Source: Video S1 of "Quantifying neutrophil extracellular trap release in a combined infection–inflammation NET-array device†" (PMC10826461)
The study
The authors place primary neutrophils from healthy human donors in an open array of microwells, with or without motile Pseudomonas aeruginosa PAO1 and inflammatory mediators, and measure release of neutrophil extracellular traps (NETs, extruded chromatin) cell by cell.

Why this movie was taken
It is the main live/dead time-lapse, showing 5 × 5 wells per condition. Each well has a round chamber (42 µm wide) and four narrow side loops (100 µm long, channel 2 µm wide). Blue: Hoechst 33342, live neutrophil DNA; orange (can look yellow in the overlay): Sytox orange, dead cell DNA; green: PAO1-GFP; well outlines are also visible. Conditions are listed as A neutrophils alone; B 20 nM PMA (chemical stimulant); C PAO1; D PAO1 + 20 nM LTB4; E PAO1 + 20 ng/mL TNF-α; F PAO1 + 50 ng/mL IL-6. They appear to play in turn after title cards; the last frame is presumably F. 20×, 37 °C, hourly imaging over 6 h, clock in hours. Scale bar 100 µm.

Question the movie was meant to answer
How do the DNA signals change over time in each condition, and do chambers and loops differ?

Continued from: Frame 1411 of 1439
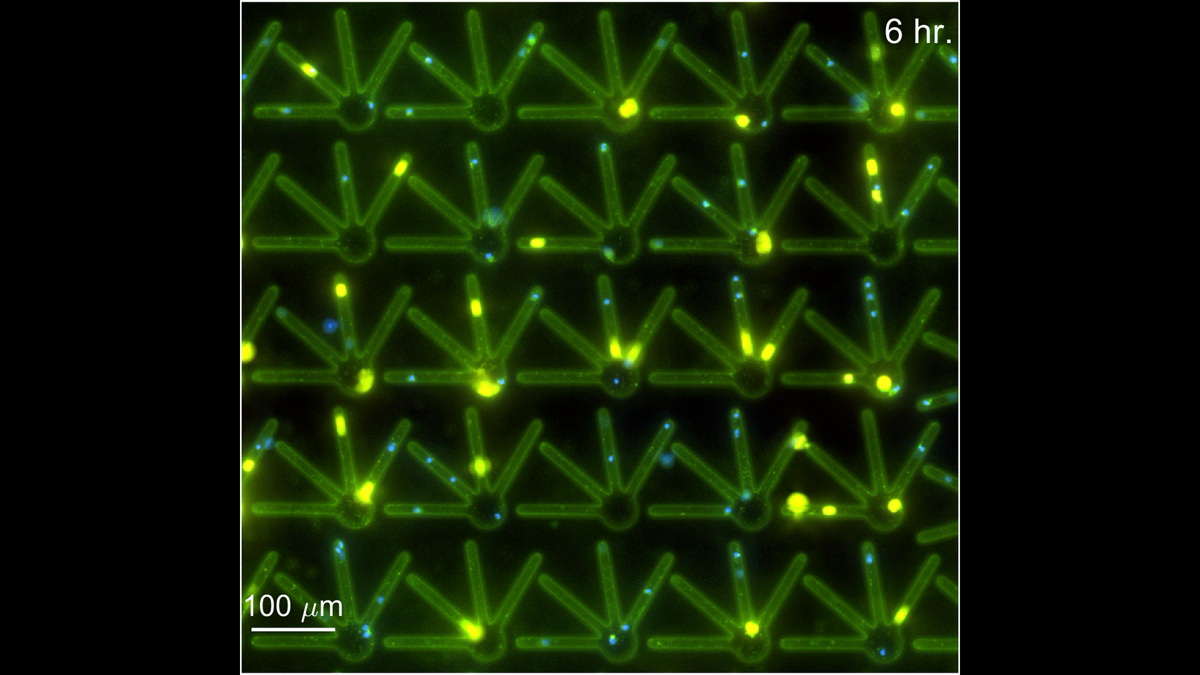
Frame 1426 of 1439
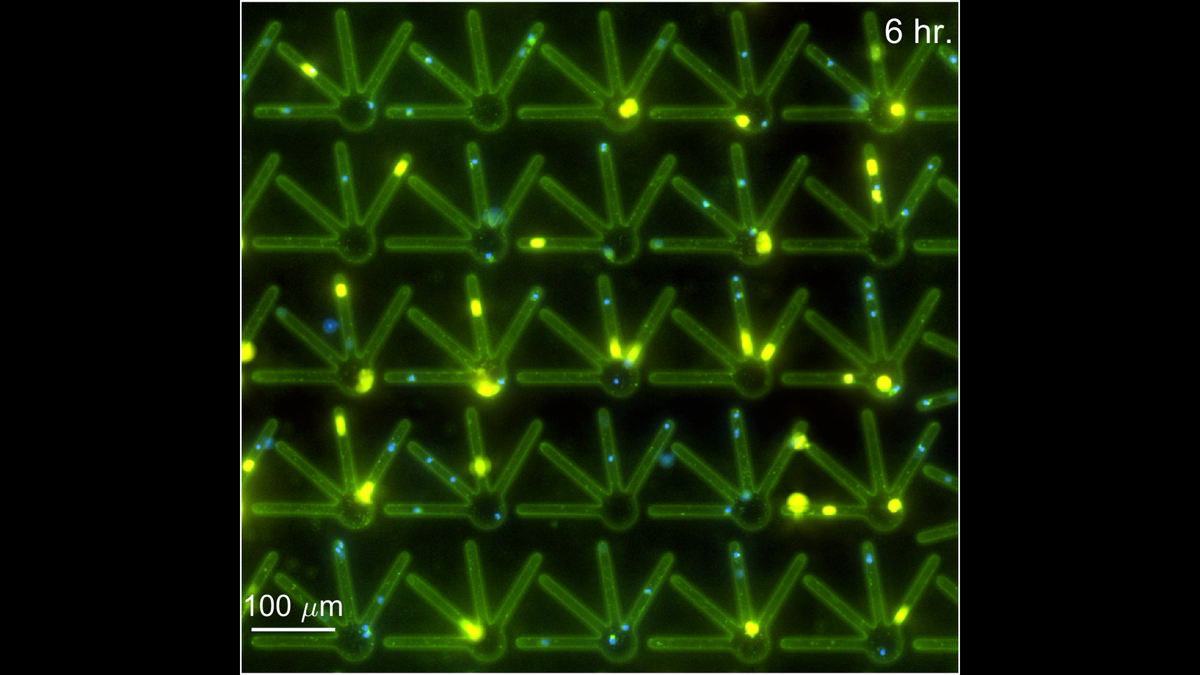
The neutrophils show no further change, because this is still the 6 h image: the same cells are Sytox-positive, roughly a third of the total, and the same intact nuclei exclude it. No experimental time has passed, so this stillness does not mean that death has stopped. The IL-6 sequence ends while deaths were still rising between hourly images, and the final toll is unknown.

Across conditions, neutrophil death ranks as unstimulated lowest, PAO1 alone, with LTB4 or with IL-6 in between, TNF-α higher, and PMA nearly complete. Only the PMA effect and the rise with TNF-α stand out, and single fields cannot separate cytokine priming from differences in bacterial load or donor.

Chambers and loops differ in chromatin shape and, with bacteria, in toll. In each of the four bacterial conditions a larger share of chamber cells is Sytox-positive at 6 h, together about half against three in ten in loops, although chamber numbers are small. Bacterial access or cell crowding could explain this. Loops probably mould decondensing DNA into rods by confinement, while chambers let it round up or spread, so the shape alone does not distinguish NETs from lysis.

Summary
Neutrophils answer threats with several defences, including release of decondensed chromatin as NETs. Hoechst marks nuclei in intact cells; Sytox marks DNA once the membrane fails, so Sytox alone reports death, not NETs.

All populations were almost entirely intact at 1 h. Unstimulated cells mostly stayed still and survived, with six of about 60 sites Sytox-positive by 6 h. PMA, which activates protein kinase C directly, brought a lag, then near-synchronous death: about five sites at 2 h, most by 3 h, nearly all by 6 h.

With PAO1, a fifth to over a third of neutrophils changed place between 1 and 2 h, then movement nearly ceased. Death was patchy, probably through individual encounters and toxins: about fourteen sites at 6 h alone and seventeen with LTB4. With TNF-α, sites rose from about twenty at 5 h to nearly forty at 6 h, roughly half the cells. IL-6 reached just over thirty of nearly 100. GFP specks and haze increased meanwhile, probably reflecting bacterial growth.

Some nuclei loosened before Sytox entry, and some chromatin later spread, which supports NET release in those cells.

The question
The movie answers this partly. The shift from Hoechst to Sytox is clear: minor and late in controls (frame 226), nearly complete with PMA (frame 451), scattered with PAO1 (703) or PAO1 plus LTB4 (952), and rising late with TNF-α (1141, 1177) and IL-6 (1411, 1426). Only the PMA effect and the TNF-α increase stand out. Single fields cannot exclude differences in donor, cell number or bacterial load; the IL-6 field visibly began with more cells and more GFP specks.

Chambers and loops differ clearly in chromatin shape: loops hold channel-filling rods, chambers rounder spots or clouds (451, 1426). They also differ in toll with bacteria: at 6 h about 36 of 73 chamber sites were Sytox-positive against 56 of 189 in loops, in the same direction in all four bacterial conditions. Counts per condition are small, and cells sharing a well are not independent. With PMA both compartments died nearly completely on a similar schedule. NETs and lysis remain incompletely separated.

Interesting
1. Some nuclei became diffuse in Hoechst about an hour or more before Sytox entry, under PMA and with PAO1. This could mark chromatin loosening before rupture. I am moderately confident under PMA, less so with PAO1, where some hazy nuclei sharpened and survived. In other work PAO1 can decondense neutrophil DNA with incomplete extrusion (PMC11984736), so such cells need not form full NETs. Confocal stacks every few minutes, with elastase or oxidase inhibitors, would test it.

2. Neighbours in the same loop had different fates, and GFP-overlapping cells died hours apart or survived through the sequence. Differences in maturity, bacterial uptake or toxin dose could explain this. The heterogeneity is clear, its cause is not. Tracking each cell's bacteria alongside its Sytox entry would help.

3. Deaths surged between 5 and 6 h with TNF-α, and rose late with IL-6, across separate wells and both compartments, more heavily in TNF-α chambers. Accumulating toxins or a bacterial density threshold could be shared triggers. I have low confidence in this, given hourly sampling. Conditioned medium, bacterial counts and cytokine-only controls, followed past 6 h, would separate these from priming.

4. Neutrophils moved between 1 and 3 h only where PAO1 was present, most with LTB4 or TNF-α, and then stopped. Crawling that ends on bacterial contact or toxin action would fit, but cells leaving focus or settling could add to it. Imaging every minute would tell.

